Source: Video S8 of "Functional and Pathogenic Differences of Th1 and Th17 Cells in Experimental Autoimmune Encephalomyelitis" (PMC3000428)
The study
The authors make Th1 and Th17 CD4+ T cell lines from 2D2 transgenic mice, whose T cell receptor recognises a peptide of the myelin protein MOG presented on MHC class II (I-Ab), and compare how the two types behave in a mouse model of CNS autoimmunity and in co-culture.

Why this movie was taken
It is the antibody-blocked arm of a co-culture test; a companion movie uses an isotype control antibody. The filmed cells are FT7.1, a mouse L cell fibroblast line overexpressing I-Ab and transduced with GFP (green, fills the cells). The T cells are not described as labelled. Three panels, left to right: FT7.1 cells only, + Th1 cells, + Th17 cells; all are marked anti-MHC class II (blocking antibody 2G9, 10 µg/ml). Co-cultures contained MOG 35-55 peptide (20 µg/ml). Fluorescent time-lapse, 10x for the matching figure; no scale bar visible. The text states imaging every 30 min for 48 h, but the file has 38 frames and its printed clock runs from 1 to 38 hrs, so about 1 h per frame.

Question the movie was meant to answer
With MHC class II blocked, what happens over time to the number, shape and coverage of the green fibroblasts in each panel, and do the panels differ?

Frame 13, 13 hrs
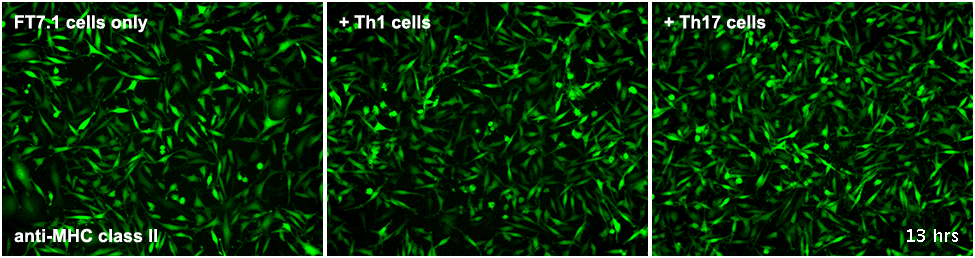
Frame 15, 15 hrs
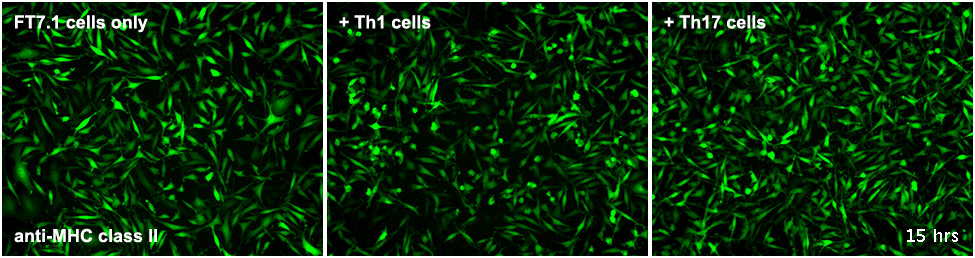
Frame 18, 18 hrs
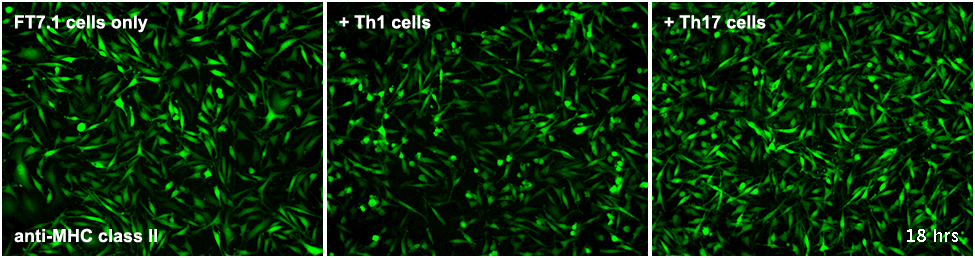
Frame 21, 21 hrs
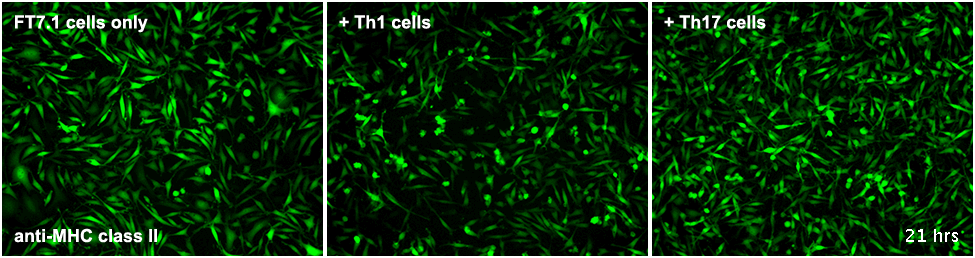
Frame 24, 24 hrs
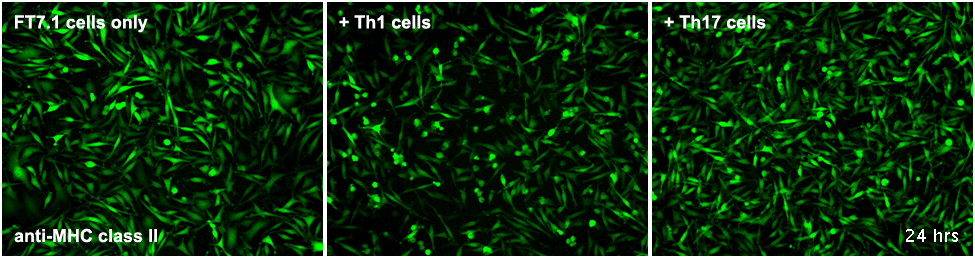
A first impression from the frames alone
Delayed, self-limiting loss of fibroblasts beside Th1 cells despite MHC class II blockade, then partial recovery. Seen: compact and lobed fibroblasts build up from about 11-15 h, bare gaps widen to about 21-27 h, then gaps narrow and compact cells become fewer. My notes put cover at about 54% at the start, 38% at the low and 47% at the end. Neither the layer alone nor the Th17 layer does this. Known: 2G9 should block I-Ab recognition. Inference: either blockade leaks for a limited period (new I-Ab reaching the surface, antibody internalised) or Th1 cells have a receptor-independent route such as TNF, lymphotoxin or FasL that fades or selects for resistant fibroblasts. The lag of roughly ten hours and the reversal are not explained by a simple blocked or unblocked reading.

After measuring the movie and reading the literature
Blocking antibody weakens, not stops, fibroblast loss
In one filmed field with MHC class II blocked, fibroblasts beside Th1 cells lost some ground between about 13 and 26 hours and then regained part of it; the paper already plots the loss, and the comeback was not faster than ordinary growth.

The deciding tests cannot be run here: no arm without peptide, with class II-negative targets, with re-dosed antibody or with a death marker was filmed for FT7.1 cells. What follows is one field per condition, and cause is inferred.

In the blocked Th1 field, the fibroblast layer holds for about 13 h, thins until about 26 h and then partly refills. Cover falls by 0.061, in 18 of 24 tiles, while fibroblasts alone and beside Th17 gain cover (2 and 6 of 24 tiles down). The return is weaker: +0.035, 15 of 24 tiles, with only 11 of 24 showing both fall and rise; an earlier baseline makes it non-significant, and counted cells do not increase. Similar rises in the other panels mean it need not concern Th1 cells.

The first reader's 54-38-47% overstates cell loss. Cells dim as the layer thins; darkening frame 1 by 30% reproduces most of the fixed-threshold drop. My preferred measure is also slightly affected, losing 0.024 for 30% darkening, so loss of cover is probably 10-15%. Lobed cells are visible but persist late, and automatic counts could not decide whether they rise and fall.

With isotype antibody, Th1 cells nearly clear the layer, after a lag of about 9 h and with flattening by 20-26 h. Delay and slowing are therefore not peculiar to blockade. With blockade the fall is about 3.8 times shallower [2.5, 7.7]. Growth after the low, 0.89 %/h, overlaps both the contemporaneous control (0.56) and controls at matched cover (1.49, 1.59); nothing requires a resistant population. Astrocytes also escape blockade partially, losing cover about 5 h later than with isotype (one movie each).

The paper largely has this. Fig 8C shows the blocked Th1 curve falling to about 0.44 of control and levelling off, whereas the text says death was 'almost completely prevented'. Dividing by a growing control hides absolute recovery. The authors mark Th1 against Th17 as not significant, which limits how strongly the panel difference can be generalised.

Leaky blockade is my preferred reading because class II is very abundant and IFN-gamma persists under blockade. Prior T-cell activation with a recognition-independent effect remains possible; FasL is unlikely only by analogy with astrocytes. What remains new is a small rise in one field: low interest.

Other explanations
(a) Recognition-independent Th1 damage (cytokines or contact), about 20%, may coexist. For: T cells freshly activated; anti-IFN-gamma partly prevented FT7.1 death, data not shown; IFN-gamma plus TNF kills a mouse osteoblast line. Against: Th1 supernatant did not lyse astrocytes, not tested on FT7.1. FasL is weakened only by analogy: anti-FasL, granzyme B inhibitor and ZVAD did not spare astrocytes; Th1 cells do express FasL and granzyme B mRNA (Fig 5). 
(b) Dimming, thinning or focus as the main cause, about 12%. For: dimming coincides and inflates area loss. Against: 30% darkening lowers log-Otsu cover by only 0.024, less than the 0.061 fall, with only about 11% dimming in that window; lobed clumps visible. 
(c) Field or density chance, about 8%. For: one field; Th1 and Th17 started denser than control. Against: the denser Th17 field does not fall; Fig 8C shows a similar Th1 fall, though its Th1-Th17 difference is marked ns. 
(d) Resistant survivors: untested; growth rate gives no support.

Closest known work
Nearest: PMC3000428, the source (opened in passages): same experiment and delayed partial loss in Fig 8C. Left as new: only the small absolute cover rise after f26 in one field, and the mismatch between wording and curve. PMC3995058 (opened): review of direct and indirect CD4 killing of class II-positive and -negative tumours; indirect killing there is in vivo, mainly through macrophages or vessels, unlike this two-cell culture. PMC6109523 (opened): IFN-gamma plus TNF slows growth and induces apoptosis of mouse MC3T3-E1 osteoblasts; no T cells, not L cells. PMC5341866 (abstract only): CD4 T cells reject class II-deleted myeloma in vivo.

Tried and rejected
Compact-cell counts by three methods: noisy, weak on the positive control. Wide-gap area and gap onset: the onset test does not detect the blocked-panel loss. Log-Otsu as brightness-proof: rejected, 30% darkening costs 0.024 of cover. Late low-threshold peak counts in isotype Th1: background noise is counted once cells are sparse. 'Regrowth slower than matched control', implied in my first draft: withdrawn, intervals overlap. Repeated frames: none, all consecutive frames differ. Searches for bystander Th1 lysis, cytokine silencing of retroviral GFP and incomplete class II blockade found no closer paper.

